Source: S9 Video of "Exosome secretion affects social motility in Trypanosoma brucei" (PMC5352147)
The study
The authors work with procyclic (insect-stage) Trypanosoma brucei, a parasite whose cells move together on semi-solid agarose and form projections from a central colony (social motility). They study vesicles and other material from stressed cells, including cells in which the RNA-processing gene SmD1 is silenced by RNAi, and test what these do to migrating parasites.

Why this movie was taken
It is one of a set in which different preparations are placed at the edge of a projection of a wild-type colony grown on a plate for about 3 days. Here the preparation is an extract (lysate) of SmD1-silenced cells, 25 µg. The black arrow labelled "SCL spot" marks where it was placed; SCL probably means silenced-cell lysate, but the paper does not define it. Single greyscale panel; no fluorescent marker is described. Olympus IX81 microscope, room temperature. Printed clock 00:00 to 14:15 hrs over 170 frames, so about 5 min per frame. Scale bar 200 µm.

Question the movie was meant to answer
How does the edge of a wild-type projection behave over time near a deposit of lysate from SmD1-silenced cells?

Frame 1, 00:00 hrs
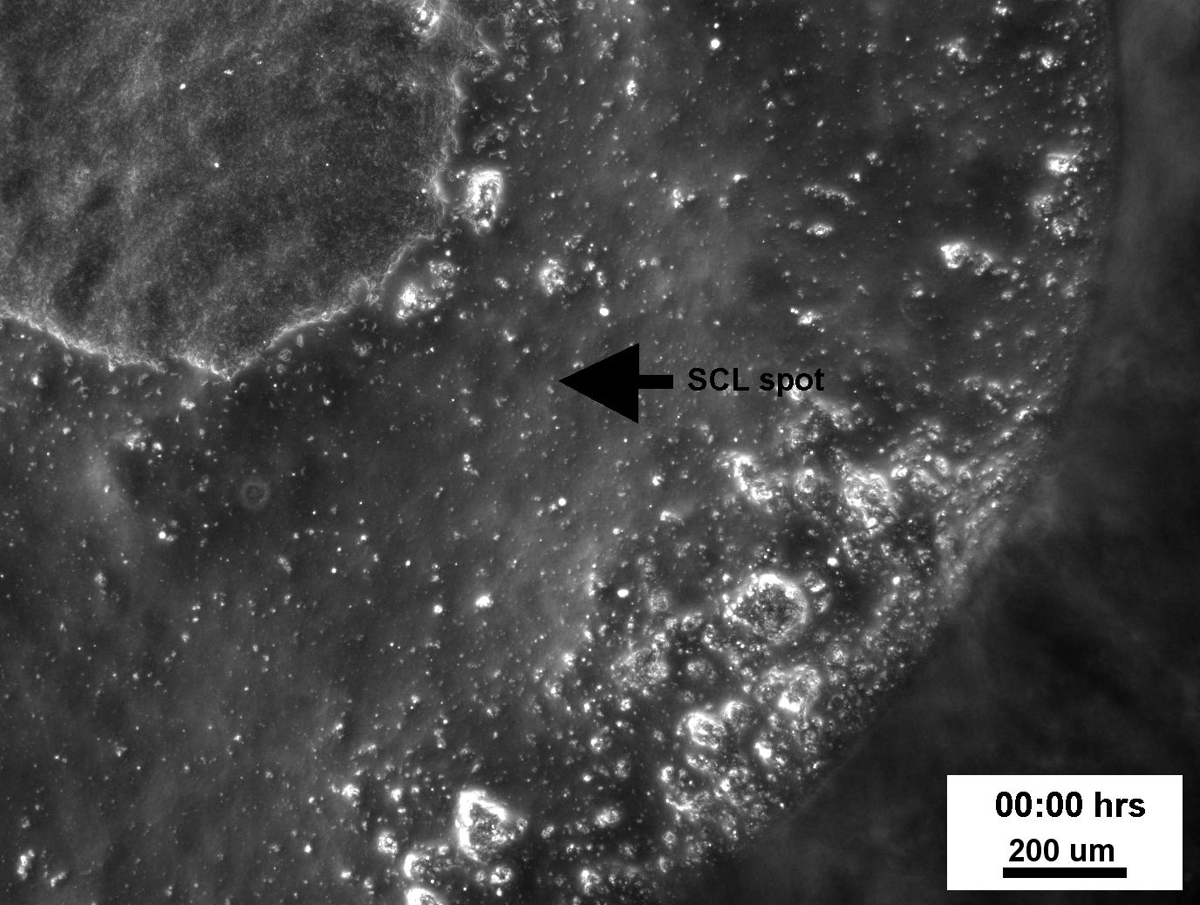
The dense sheet in one corner is probably the tip of a wild-type projection: thousands of procyclic trypanosomes packed in a thin film of fluid on the agarose, too crowded here to resolve singly. Each cell swims by beating a flagellum attached along its body. In known social motility, surface moisture confines the cells as a group, and dividing, swimming cells push the front outward. Other work shows that projections turn away from one another and that cAMP and pH sensing help steer them, so the front can respond to chemical cues.

The experiment asks whether lysate from SmD1-silenced cells carries such a cue. SmD1 is a core protein of the splicing machinery, so its loss stresses the cell, and the lysate mixes soluble contents with membranes and debris.

At time zero the community is still cohesive, with a sharp, bright, continuous margin. The deposit appears to reach that margin already: its particles surround the tip, and its clumps are densest toward the far curved border, probably where the drop dried. The small curved bodies just outside the margin could be stray parasites or lysate remnants. One frame cannot show whether the front is advancing, stalled or retreating.

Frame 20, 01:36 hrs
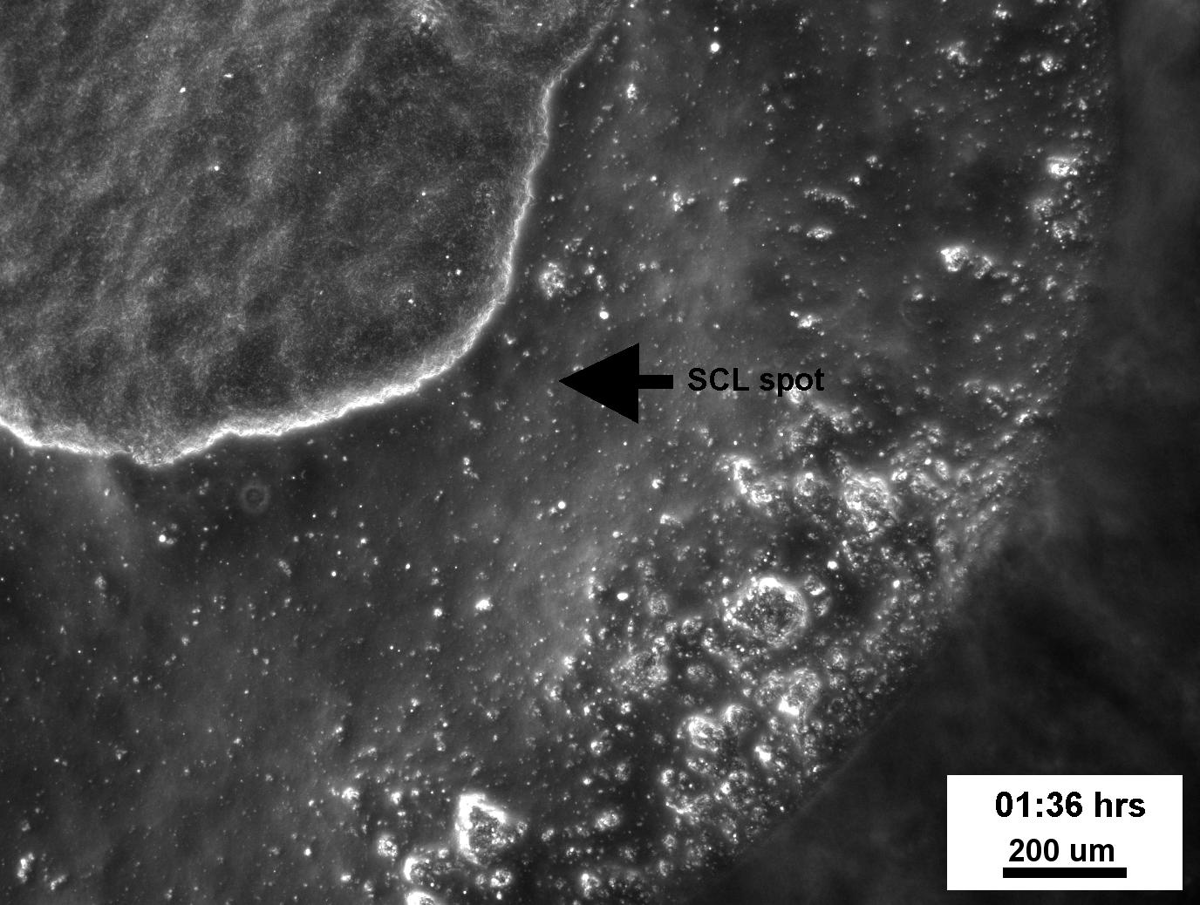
The community is advancing into the lysate. Over 96 minutes the front of the projection moves roughly 100-170 µm on both sides of the tip, or 1-2 µm per minute, with no sign of turning back. Single trypanosomes swim several micrometres per second in other work, so this pace probably reflects the group pushing its film of fluid outward. Division takes many hours, so cells arriving from behind probably supply much of the advance.

The parasites overrun what lies in their path: the two lysate clumps touching the margin are engulfed within about 50 minutes and lose their outlines, perhaps covered or broken up by beating cells. The front buckles around them, then becomes smoother with a brighter rim. That suggests cells crowding at the edge or a steeper fluid edge, which optical contrast alone cannot separate.

So contact with lysate does not repel these cells immediately. A slower response remains possible, and fluid from the drop might even ease spreading.

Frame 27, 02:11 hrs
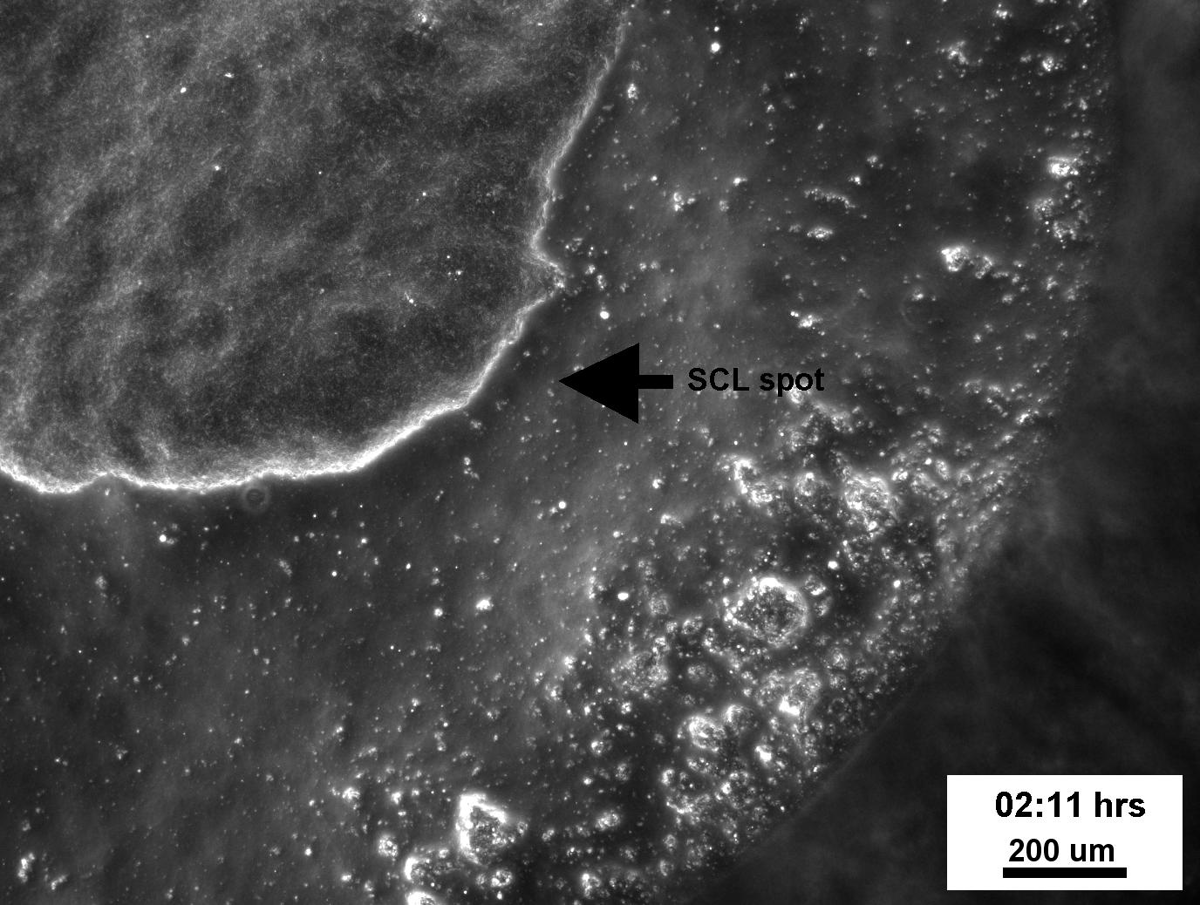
The parasites keep pushing into the lysate, and the front shows no retreat. Along the far side of the tip it gains about 40-90 µm in 35 minutes, or 1-2.5 µm per minute, so it is moving at least as fast as before. The cells' earlier leading bulge gains least while its neighbours catch up, leaving a broader front with a shallow notch. This would fit a shared fluid edge whose surface tension evens out local differences.

Meeting another lysate clump speeds the front locally. The margin touches the clump near the arrow at about 02:01, and within five minutes it juts around it by roughly 40 µm, while the stretch just beside it lags. Such a jump suggests that capillary forces pull the film onto the clump and carry cells along; attraction of the cells to it is possible but less likely.

Behind the rim, the streaked texture rearranges every few minutes, consistent with parasites still swimming in shifting collective streams. Nothing yet suggests that lysate immobilises or repels them.

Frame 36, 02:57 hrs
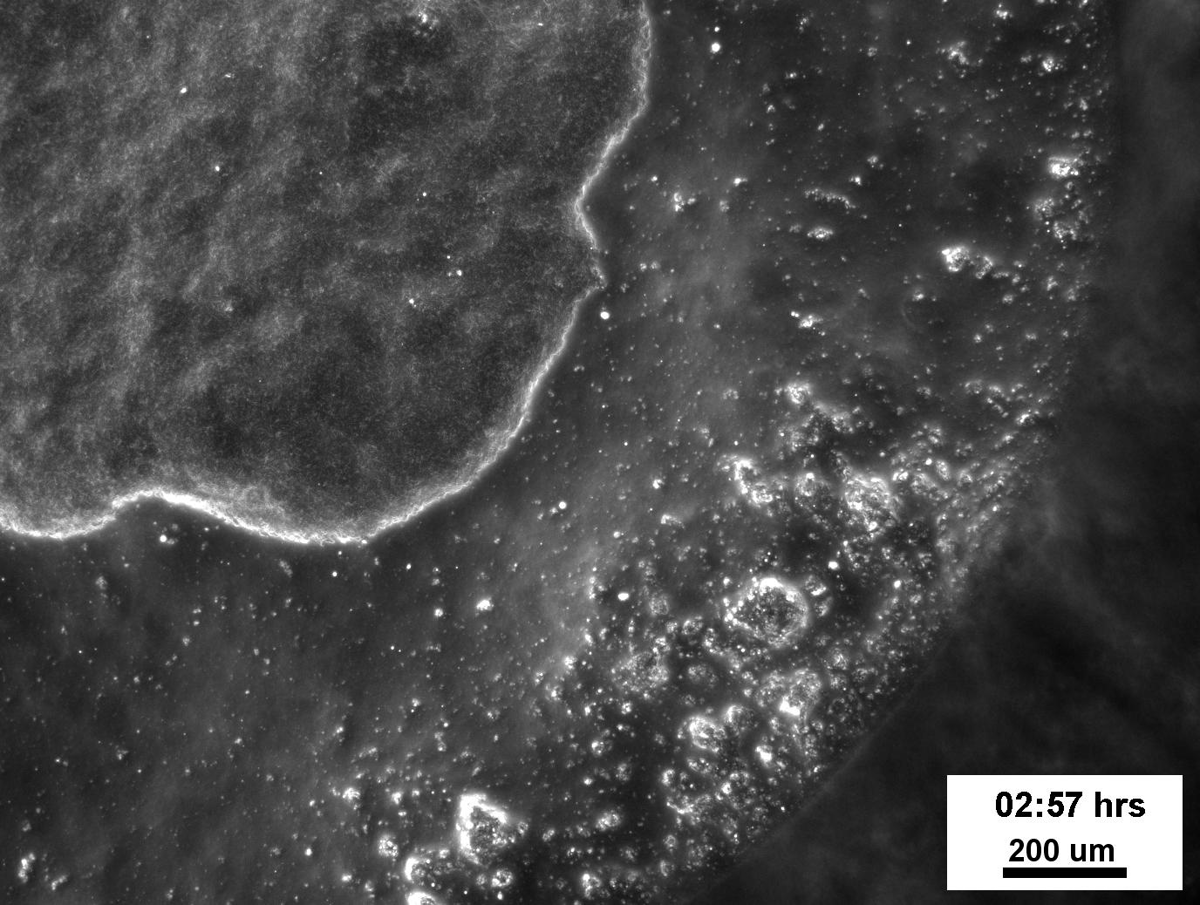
The parasites keep pushing into the lysate, but their front is now splitting into lobes. Over 46 minutes the part of the projection nearest the densest clumps gains about 80-125 µm, up to 2.7 µm per minute, and the lobes on either side gain about 70-110 µm. Between two lobes, the shallow notch barely moves (roughly 15 µm) and deepens to about 80 µm. This weakens my earlier suggestion that surface tension was evening out the front.

The cells' jut around the clump near the arrow flattens by about 02:26. The margin then lags beside it again, forming a second notch as the neighbouring lobe advances. No large clump blocks the stalled notch, so uneven cell supply, a thinner fluid film or poorer wetting there are all plausible; a local inhibitory cue cannot be excluded. Lobing also occurs in ordinary social motility, so it need not be a response to lysate. The community still shows no retreat or general slowing.

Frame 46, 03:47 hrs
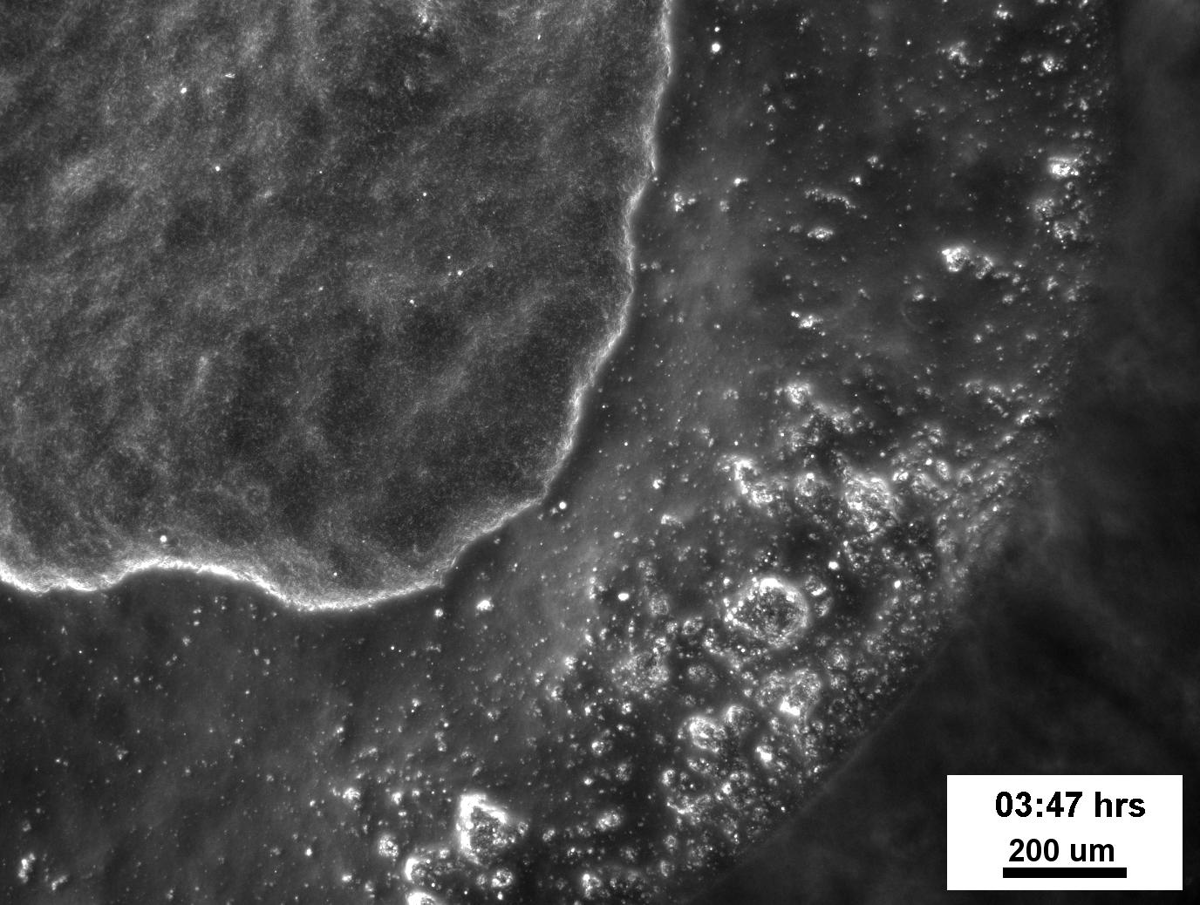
The projection keeps invading the lysate, and its lagging stretches of front now catch up. The notch between the lobes advances about 40 µm from 02:57 to 03:22, then about 65-70 µm in the next 25 minutes, while the lobe nearest the clumps slows slightly. The notch first deepens to roughly 90 µm, then shallows; the second notch nearly disappears. The earlier stall was therefore temporary, which argues against a lasting local inhibitory cue. Incoming cells and fluid probably fill these recesses, helped by surface tension. The community advances unevenly, about 95-115 µm near the notch and clump-facing lobe but only about 30-35 µm along its upper flank, farther from the tip.

The speck ahead of the notch meets the margin at 03:32 and is overrun without moving. Specks inside the sheet also hold their positions while the streaked texture rearranges, so the parasites are probably streaming over fixed debris rather than sliding forward as a solid sheet. Still no retreat is visible.

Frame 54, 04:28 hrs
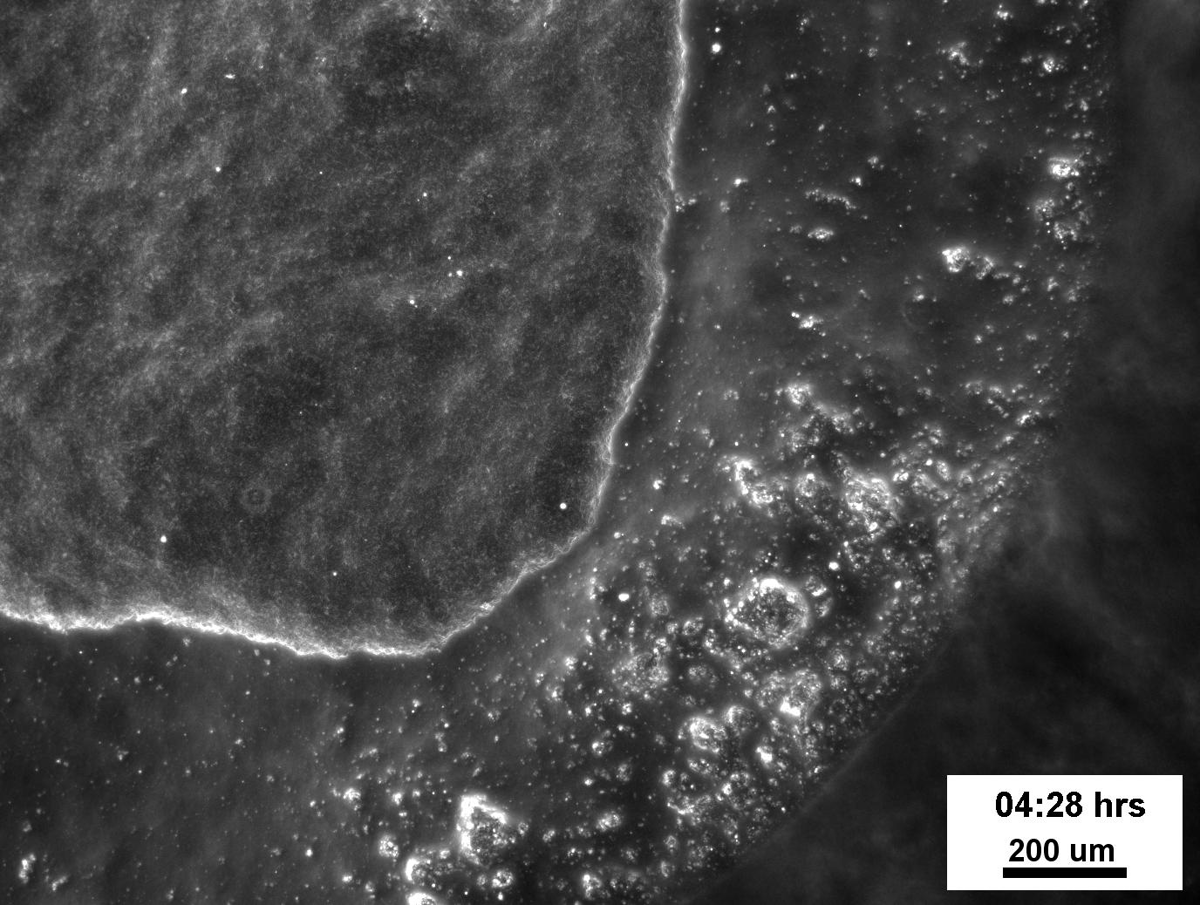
The projection continues to invade the lysate, with cells and fluid still filling its recesses. In 41 minutes the front gains about 85-90 µm around the tip and at the notch, roughly 2 µm per minute, compared with about 60-75 µm at the neighbouring lobes. The notch gains steadily and becomes about half as deep, confirming that its earlier stall was temporary. The upper flank advances only about 25 µm, so the community is still extending mainly at its tip. Cell supply toward the tip could explain this without attraction to lysate.

Small obstacles still tug on the front. The margin comes to a point at a bright speck around 04:02, then passes over it while the speck stays in place. This again suggests that capillary forces draw the film to wettable debris. Streaks behind the rim keep shifting over fixed specks, so the parasites probably remain motile. With the densest clumps now under about 100 µm away, the cells show no retreat or general arrest.

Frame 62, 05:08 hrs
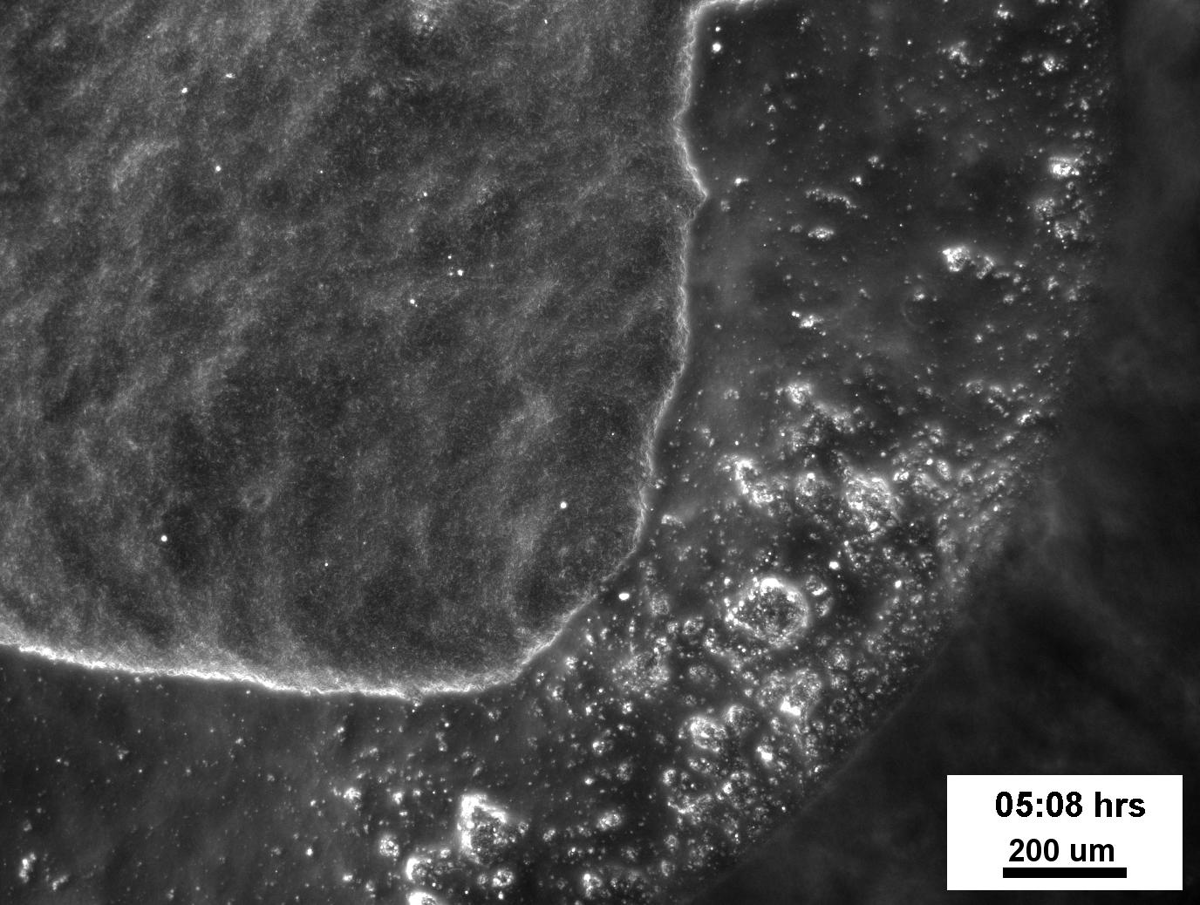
The projection is now driving its tip into the fringe of the dense lysate, and the cells still do not turn back. In 40 minutes the clump-facing front gains about 100-115 µm, up to nearly 3 µm per minute, against about 50-60 µm along the neighbouring lobe. This is at least as fast as before, so closer contact with the debris has not slowed the community.

The notch gains nearly 100 µm and is gone by about 05:03, leaving an almost straight front, probably through cell inflow and surface tension. On the upper flank, by contrast, cells barely gain above a point that forms by 04:43 and persists, suggesting local pinning of the film. At the field edge, a margin extending at least 100 µm outward first appears at 05:08. It could be a new lobe or a neighbouring part of the colony entering view, so its speed is unknown.

A ring-like mark beneath the shifting streaks stays fixed, again suggesting that motile parasites stream over attached material.

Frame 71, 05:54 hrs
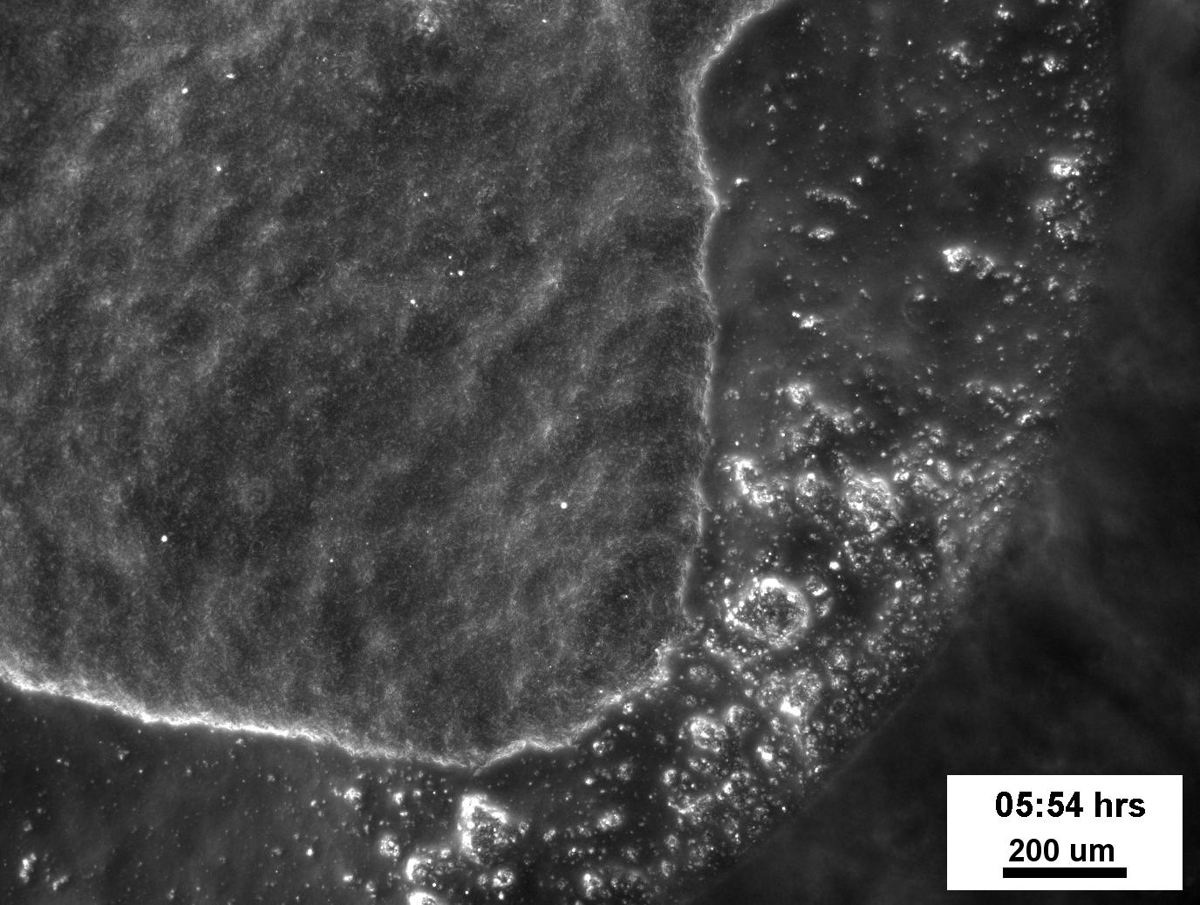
The projection has invaded the dense lysate itself, and its tip speeds up rather than stalling. The cells facing the clumps gain about 150-160 µm in 46 minutes, over 3 µm per minute and the fastest yet, against about 50-105 µm along the flanks. Much of this comes early: between 05:13 and 05:23 the front spreads into the debris fringe and its crisp rim disappears there, then a ragged rim re-forms. The film probably wicked between wettable particles, flattening its edge, and parasites then refilled it. Direct attraction to lysate could add to this but is not needed to explain it.

The point on the upper flank gains under 20 µm while cells just below catch up, supporting local pinning. The margin that appeared at the field edge is now seen advancing, by about 75 µm, and reaches a bright speck by 05:54.

The cells keep streaming over the fixed ring-like mark, so even with large clumps about 50-70 µm away, the community shows neither repulsion nor arrest.

